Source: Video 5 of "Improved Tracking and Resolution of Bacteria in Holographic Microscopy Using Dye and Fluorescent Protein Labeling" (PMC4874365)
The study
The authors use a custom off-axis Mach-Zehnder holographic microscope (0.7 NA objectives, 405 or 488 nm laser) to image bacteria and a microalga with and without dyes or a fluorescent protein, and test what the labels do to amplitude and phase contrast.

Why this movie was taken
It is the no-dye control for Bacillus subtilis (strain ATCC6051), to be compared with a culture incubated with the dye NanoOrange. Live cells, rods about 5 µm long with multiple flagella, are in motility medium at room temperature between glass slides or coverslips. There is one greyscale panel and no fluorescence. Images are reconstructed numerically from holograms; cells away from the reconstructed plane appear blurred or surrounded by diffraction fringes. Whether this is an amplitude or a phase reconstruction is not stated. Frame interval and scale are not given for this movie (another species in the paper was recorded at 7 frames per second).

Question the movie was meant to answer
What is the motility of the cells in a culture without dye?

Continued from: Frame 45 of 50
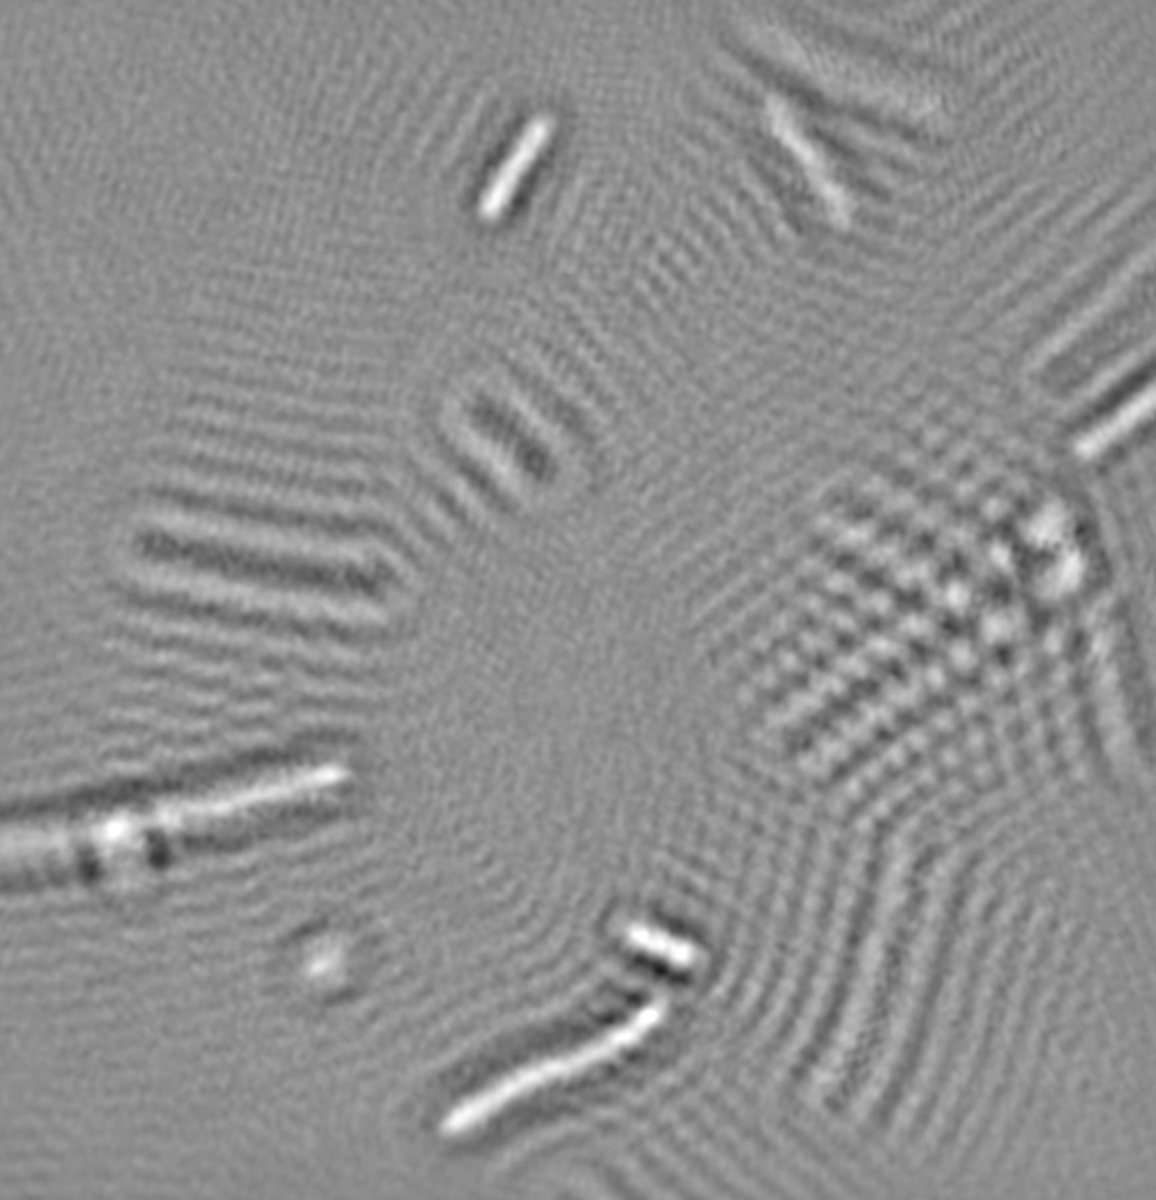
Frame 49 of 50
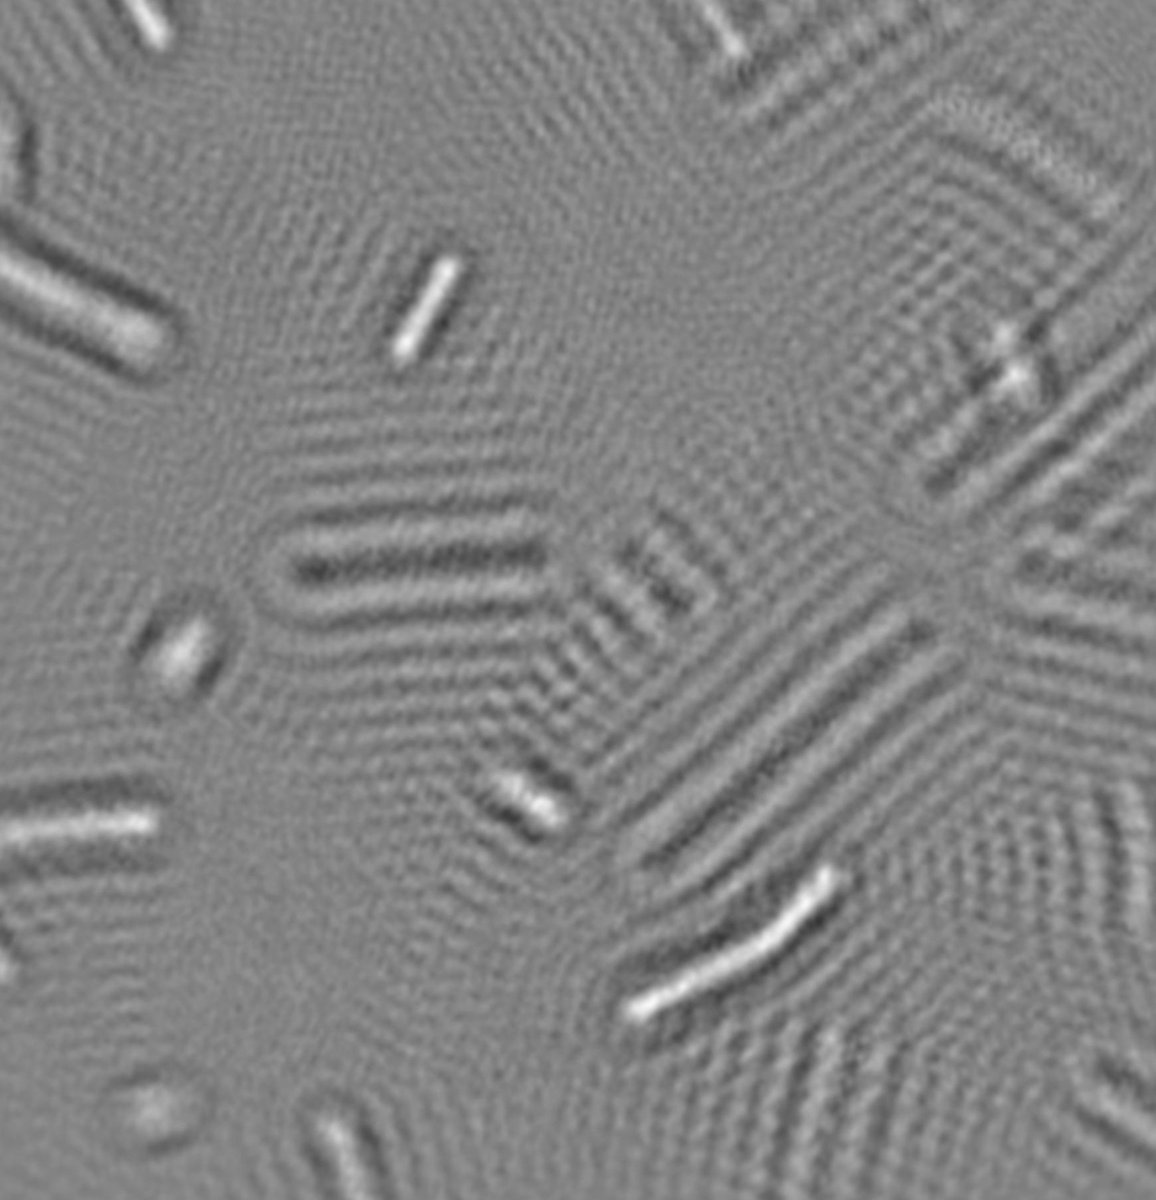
The undyed cells are still swimming near the end of the clip, and the bright short rod has kept its new course, strengthening the tumble reading. It travels over two of its own projected lengths, partly sideways to its body, so the re-formed flagellar bundle probably pushes with some wobble. It then slows in projection and fades, probably as it tilts out of focus.

The long body from below passes without visible contact. Its leading part bends one way, then the other, then back while the same end leads, supporting a rolling fixed bend over active flexing.

The compact cell overlapping the departing long body emerges on the far side while both keep their courses, so they were not attached and probably lay at different depths. The lattice at right resolves into separate, defocused long bodies.

Most traceable short and long cells advance about one and a half to two short-rod lengths. Without dye, swimming is thus widespread and sustained, with mostly smooth runs and one probable tumble.

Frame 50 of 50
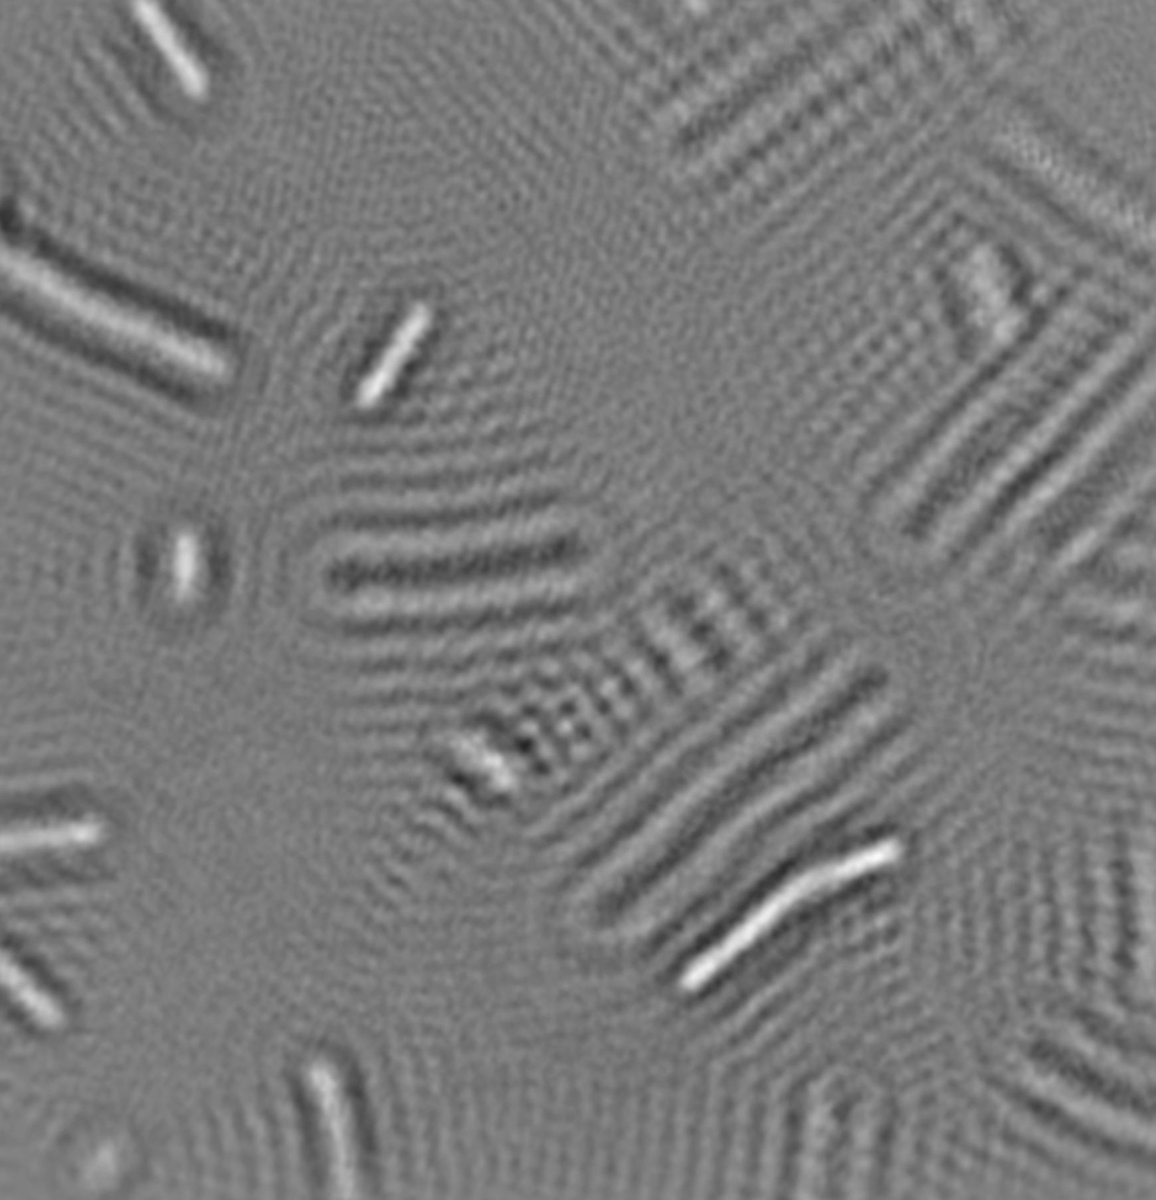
The undyed cells are still running in the last frame, with no general slowing over the clip. Most traceable swimmers, short or long, advance about half a short-rod length, matching the pace of earlier intervals, so their flagellar motors are evidently still powered.

The bent long body rolls again: its kink flips to the opposite side while staying about a third of its length behind the same leading end. Beside it, the defocused long rod slides the other way along its own axis, a close antiparallel pass that bulk flow cannot explain and that depth separation makes possible. The compact cell at left moves farthest in projection, sharpening and swinging its axis as it nears the focal plane, perhaps wobbling. The fading short rod, probably the one that tumbled, continues along its axis.

This baseline is widespread, persistent swimming in three dimensions. Without a frame interval or scale, it gives neither absolute speeds nor roll rates.

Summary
*Bacillus subtilis* swims by rotating flagella rooted along its body. In other work, bundled filaments push the cell through runs, and loosening the bundle lets it tumble. The flagella are not resolved here, so body movement has to report their activity. From frame 3, short rods and long bodies travel along their own axes in different, often opposite directions, which rules out bulk flow as the main cause.

Through frames 4–21 the longest body, probably a chain, swims out with the same end leading while its bend, a little over half its length back, flips from side to side. This fits a fixed kink carried round by body roll, probably counter-rotation against the flagella. Cells sharpen, blur and cross with little deflection through frames 21–40, so they probably swim at different depths. One short rod probably tumbles at frames 42–43 and holds its new course to the end. Traceable cells still advance roughly half a short-rod length per new image at frame 50, much as at the start. Times are frame numbers because the interval is not given; thirteen frames exactly repeat the one before, so the film holds 37 distinct moments.

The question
Undyed cells are actively motile. Most traceable short rods and long bodies make sustained, mostly smooth runs in three dimensions. Frames 3–4 show directed, opposing travel; frames 4–14 show even a compact ringed cell crossing steadily to the edge of the field; frames 9–21 show the rolling chain; frames 34–40 show swimmers separating after crossing; frames 42–45 show the probable tumble; and frame 50 shows motility persisting. One compact cell tipped and wobbled with little travel in frames 8–13, so not every cell made progress.

The movie answers clearly whether the culture swims, but only partly how well. Without an interval or scale it gives no absolute speed, tumble rate or roll rate, and out-of-focus cells prevent a reliable motile fraction. It cannot show the dye's effect alone.

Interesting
1. *Long bodies swim as rolling, bent units.* Kinks flip sides while the same end leads (frames 9–21, 45–50). Flagella of joined cells may cooperate, although these could be single filaments. Flips often come between consecutive images, so the roll is too coarsely sampled to give a rate. I am fairly confident of rolling, less so of chains. Membrane and flagellar labelling with fast three-dimensional imaging would show septa, bundles and roll, and exclude flexing or undersampled turns.

2. *Projected pace depends little on length.* Short and long swimmers cover similar distances around frame 40, although one short rod outpaced the long bodies around frame 25. In *E. coli*, added flagella offset the drag of longer bodies, giving one speed over many lengths (PMC11539103); *B. subtilis* may do the same. Confidence is low to moderate, given few cells and unknown tilt. Three-dimensional tracking with flagellar counts, across mutants with altered flagellar number, would test this.

3. *Clear tumbles are rare.* Only one is probable. That rod's body swings one way and then about 60 degrees back, and its path zigzags before and after, so wobble contributes; but its mean heading shifts by roughly 60 degrees and stays shifted. Motors may be biased toward running, or brief tumbles may fall between frames; short tracks also undercount them. Confidence is low. Faster, longer tracking of wild type beside smooth-swimming and tumble-biased chemotaxis mutants would distinguish these.

